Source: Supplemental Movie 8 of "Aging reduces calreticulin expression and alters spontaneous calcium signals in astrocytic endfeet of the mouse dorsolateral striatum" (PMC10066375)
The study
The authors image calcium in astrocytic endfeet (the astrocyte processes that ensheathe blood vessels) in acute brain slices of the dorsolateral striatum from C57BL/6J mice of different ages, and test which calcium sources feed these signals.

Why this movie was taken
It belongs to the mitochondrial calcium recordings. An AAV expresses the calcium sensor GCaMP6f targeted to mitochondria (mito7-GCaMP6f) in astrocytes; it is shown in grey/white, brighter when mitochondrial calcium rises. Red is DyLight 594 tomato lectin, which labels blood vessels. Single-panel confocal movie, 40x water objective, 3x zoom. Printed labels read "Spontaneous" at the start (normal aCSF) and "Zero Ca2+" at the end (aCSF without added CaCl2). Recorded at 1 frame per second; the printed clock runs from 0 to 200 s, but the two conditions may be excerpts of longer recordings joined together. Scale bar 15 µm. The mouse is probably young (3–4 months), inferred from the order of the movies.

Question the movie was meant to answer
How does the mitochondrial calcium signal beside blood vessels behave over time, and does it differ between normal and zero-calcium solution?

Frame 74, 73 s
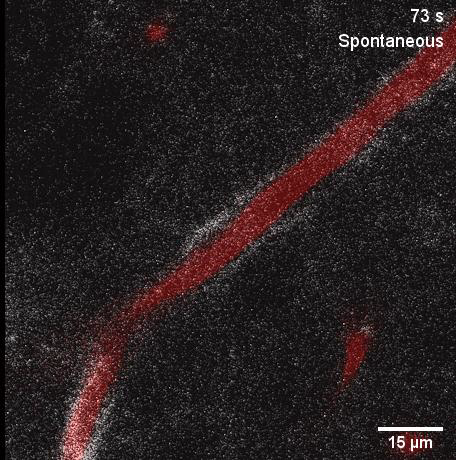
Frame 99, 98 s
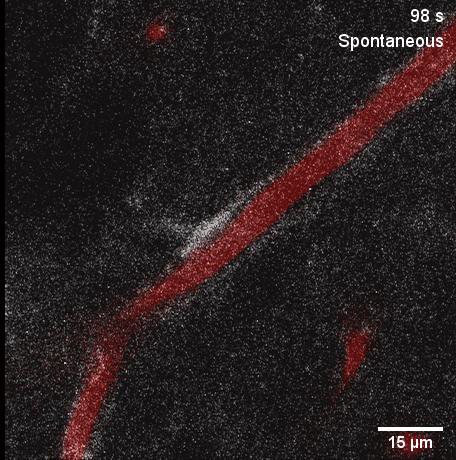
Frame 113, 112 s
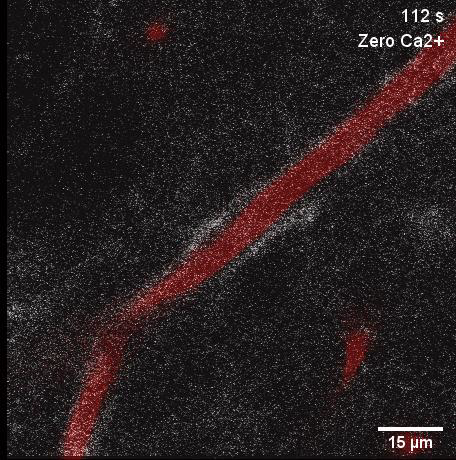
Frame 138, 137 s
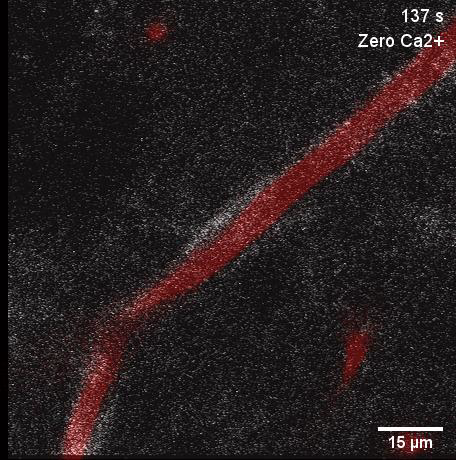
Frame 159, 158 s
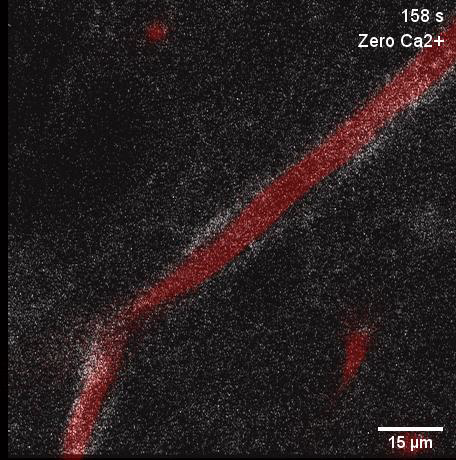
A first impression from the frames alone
The branch loads before its endfoot in three events, suggesting signals sent from the astrocyte toward the vessel. Seen: the branch brightens before the endfoot at about 60-63, 92-98 and 165-176 s. In the second event the rise travels from a small outer patch along the branch at about 10 µm/s. In the third, the endfoot signal spreads outward from the branch end along 25-30 µm of flank. Inference: calcium or IP3 moving down a process recruits endfoot mitochondria. Endfoot calcium is often treated as local, so a resolved process-to-endfoot order in the mitochondrial signal is worth attention. Graded uptake speed after a shared trigger remains possible.

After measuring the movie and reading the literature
Astrocyte branch sometimes loads calcium before its endfoot
In three of five timed bursts at one astrocyte endfoot, mitochondria in a thin branch took up calcium one to seven seconds before those in the vessel-hugging foot it appears to join, but in the other two the foot rose together with the branch or before it, so the order is not fixed and cause is untested.

Cause cannot be tested here: no cytosolic calcium, z-stack or local stimulation exists. What can be tested is order. At this endfoot the branch leads in 3 of 5 timed bursts. In those three, endfoot minus branch half-rise is 1.4, 2.0 and 6.7 s, intervals exclude zero, and the lag is nearly the same at 30, 50 and 70% of the rise. Drift is under 2 pixels and a distal region is flat.

The second event is best. An outer patch half-rises at frame 93.1, the branch at 94.2 to 94.8, the junction at 96.8 and the middle of the endfoot at 98.2, about 7 µm/s in the outer part. The join between the two conditions cuts it off at frame 100. In the third, in nominally calcium-free solution, the endfoot signal spreads from the branch end over about 30 µm at about 9 µm/s.

Much speaks against a simple relay. The reader left out bursts at frames 17 and 39, where lags are -0.3 and -1.0 s; the larger seems to begin in mid-endfoot. In event 1 the endfoot was already active and a distant sheath stretch rose as early as the junction. In event 3 the opposite flank rose with the endfoot, 7 s after a branch signal already fading. The outer patch is clear in only one of three events, and small patch or outer-branch rises near frames 124 and 132 had no junction burst.

Movie 9, from an aging mouse, shows a bright process entering an endfoot. Of five timed endfoot bursts, two are process first, one is endfoot first with spread back into the process, one has fronts from both sides and one is mixed; a sixth wave stops short of the endfoot. No other movie was timed.

I favour occasional store-driven waves between process and endfoot, seen through their mitochondria. That mechanism is inferred. A shared trigger with unequal delays is the main rival, and I give event 3 only 0.35 of being branch triggered.

The source paper measures speed and direction for the membrane sensor but not for mitochondria; figure 7b shows this field with initiation arrows on the vessel only. Cytosolic process-to-endfoot waves are known. What remains new is mitochondrial timing in two endfeet. Ten searches of open papers found none, and the lab's earlier mitochondrial paper could not be checked. A new case of a known kind: real, few, not one-way.

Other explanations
(1) Common upstream trigger with different latencies or uptake speeds, about 0.25. For: variable lags, distant sheath as early as the junction in event 1, both flanks together in event 3. Against: graded order along the branch in event 2.
(2) Branch belongs to another cell or depth and the order is coincidence, about 0.12. For: no z-stack, three events, one lag of 6.7 s. Against: post hoc p = 0.003 and the branch meets the sheath in the image.
(3) Drift, focus, splice or bleed, about 0.03. Against: stable image, flat distal region, branch gaining only 10-17 grey levels against 85 in the endfoot at frames 38-41. Those weak rises, and hence the lags at 17 and 39, may include out-of-focus endfoot light.
(4) A fixed astrocyte-to-vessel direction: not supported. Movie 9 frame 163 runs endfoot 159.9-161.8, node 163.2, process 164.0-165.0, the one clear reverse case; in Movie 8 bursts 17 and 39 only lack a branch lead.

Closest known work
Nearest opened: PMC10066375 (source). Same preparation; direction and speed of membrane-sensor waves towards and away from the vessel. Left as new: timing of the mitochondrial signal between a process and its endfoot, 3 of 5 here and 2 of 5 in Movie 9 process first.
PMC4354411 (opened, a check, review): cytosolic calcium signals propagate along processes into endfeet; IP3 uncaged in an endfoot does not spread to the soma. Same order; differs in cytosolic and evoked signal. The one clear reverse case (Movie 9) goes into the process, not shown to reach a soma.
PMC9650392 (opened): endfoot transients mostly restricted to individual endfeet, cytosolic, in vivo.
PMC7649784 (opened): ER and mitochondria packed at endfeet; passages read give no such timing.
PMC7758506 (opened by keyword only): no match.
PMC10278990 (abstract only): distal processes to soma, cytosolic.
Ten searches found no paper timing mitochondrial calcium from process to endfoot in the open collection; the lab's earlier mitochondrial paper (ref. 41) was not found there, so it remains unchecked.

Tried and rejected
Drift (under 2 px; the static lectin layer cannot report vessel motion). No repeated frames, but a join at 100/101 truncates event 2. Threshold bias: lags the same at 30, 50 and 70% of rise. One-way direction: not supported. Cross-correlation of rises peaks at +1 s in normal solution (shift p below 0.02, limited by few shifts) and +6-7 s in zero calcium (p = 0.05, one event): not evidence that calcium removal slows transfer.

